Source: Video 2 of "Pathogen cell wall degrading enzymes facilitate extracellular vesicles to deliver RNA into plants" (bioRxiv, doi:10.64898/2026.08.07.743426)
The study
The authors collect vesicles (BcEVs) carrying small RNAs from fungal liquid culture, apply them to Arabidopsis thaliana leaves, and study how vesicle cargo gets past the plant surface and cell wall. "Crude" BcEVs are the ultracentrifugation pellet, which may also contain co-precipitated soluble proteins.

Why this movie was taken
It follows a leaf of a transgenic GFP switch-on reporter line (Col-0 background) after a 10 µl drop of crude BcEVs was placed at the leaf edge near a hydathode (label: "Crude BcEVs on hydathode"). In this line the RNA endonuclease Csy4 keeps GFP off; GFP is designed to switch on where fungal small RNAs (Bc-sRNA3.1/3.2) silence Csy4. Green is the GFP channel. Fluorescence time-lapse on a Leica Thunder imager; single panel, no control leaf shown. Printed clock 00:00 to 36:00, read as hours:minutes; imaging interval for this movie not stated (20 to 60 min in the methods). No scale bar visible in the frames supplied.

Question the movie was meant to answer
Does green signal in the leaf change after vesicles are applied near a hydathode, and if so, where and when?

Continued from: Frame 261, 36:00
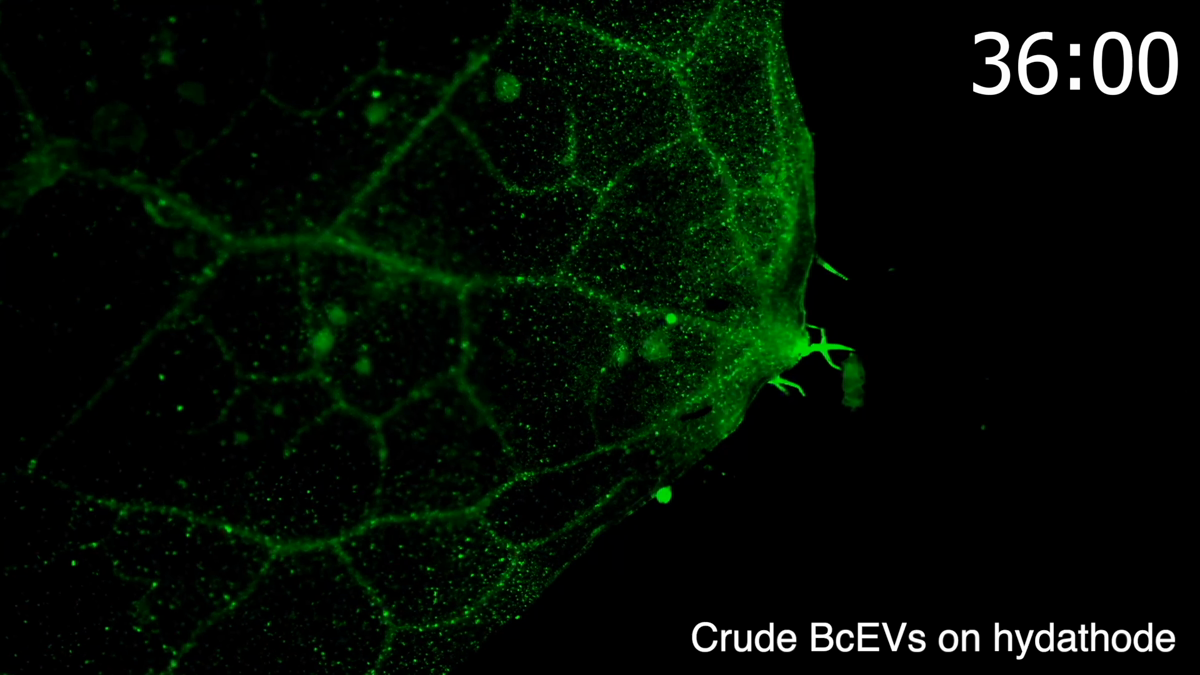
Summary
The reporter leaf turns small-RNA delivery into GFP: fungal RNA must cross the cuticle and wall, silence Csy4, and outlast existing Csy4. Hydathode water pores bypass the cuticle, but epithem cells still have walls.

At 00:00 the tooth glows weakly and veins are faint. The applied drop, distinct from about 04:10, shrinks against the tooth while its own fluorescence brightens, probably through evaporation plus refraction. Meanwhile the tooth and margin gain a diffuse glow, doubling by about 12:10 and tripling by 16:10. The drop's contact slips at 15:20–15:30 and most of the liquid is lost by 17:40; the tooth then loses only about a tenth of its glow and the margin none. The glow spreads inward, peaks near 20:00, and partly fades.

Inner veins do not simply rise. They sharpen to about 05:00–07:10, fade together with blade specks until about 20:00, then return, gain most between 21:30 and 30:00, and level off. The dip is probably focus or leaf tilt. Several veins nevertheless finish well above their early best while specks do not, so focus alone is unlikely to explain the net gain.

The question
Yes, signal changes in two places, but its cause is not settled. First, the tooth and adjoining margin brighten progressively from the first hours, to about 3.6 times the starting level near 19:50, and end at about twice it. The bright zone advances inward, reaching half its eventual level just behind the tooth at about 11–12 h and at its farthest extent at about 19 h. Second, veins inside the blade gain late and persist, including branches far from the hydathode.

Slow local onset beside the wet pores fits small-RNA delivery. So does fluorescent crude liquid soaking in, especially as the glow declines after drying. No responding cells are resolved, and the front is not seen to reach the distant veins. In the study's whole-leaf movie, also with crude vesicles, confined patches rise from about 10–15 h and keep rising to 48 h, a clearer switch-on; teeth and veins already glow there at 00:00. Infection by the living fungus raised GFP in this type of reporter clearly after 24 h (PMC10766185). Without mock-treated or reporter-off leaves, fungal small RNA is not shown to be the cause here.

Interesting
1. The hydathode glow spreads inward before and after the bath collapses. A silencing signal moving cell to cell, or liquid creeping through air spaces, could explain it. The spread is fairly sure; its cause is not. Test mock drops, vesicles lacking Bc-sRNA3, and an inert fluorescent tracer, with cross-sections and humidity that prevents drying.

2. Veins recover in order from the tooth inward. Xylem-borne cargo or a mobile silencing signal would give this order, but specks return in the same order, so refocusing is a serious rival. Test with z-stacks, constitutive-GFP leaves and Csy4 measured in dissected veins.

3. Branched arms beside the tooth are almost certainly trichomes. Projections stand there at 00:00, and are later bared as the liquid drains. One on the upper margin probably pinned the drop until it slipped at 15:30. If the drop was no more than 10 µl, the arms are at most a few hundred micrometres long. They could hold vesicles against the pores, or simply autofluoresce. Test in glabrous *gl1* plants crossed to the reporter, using brightfield and labelled vesicles.

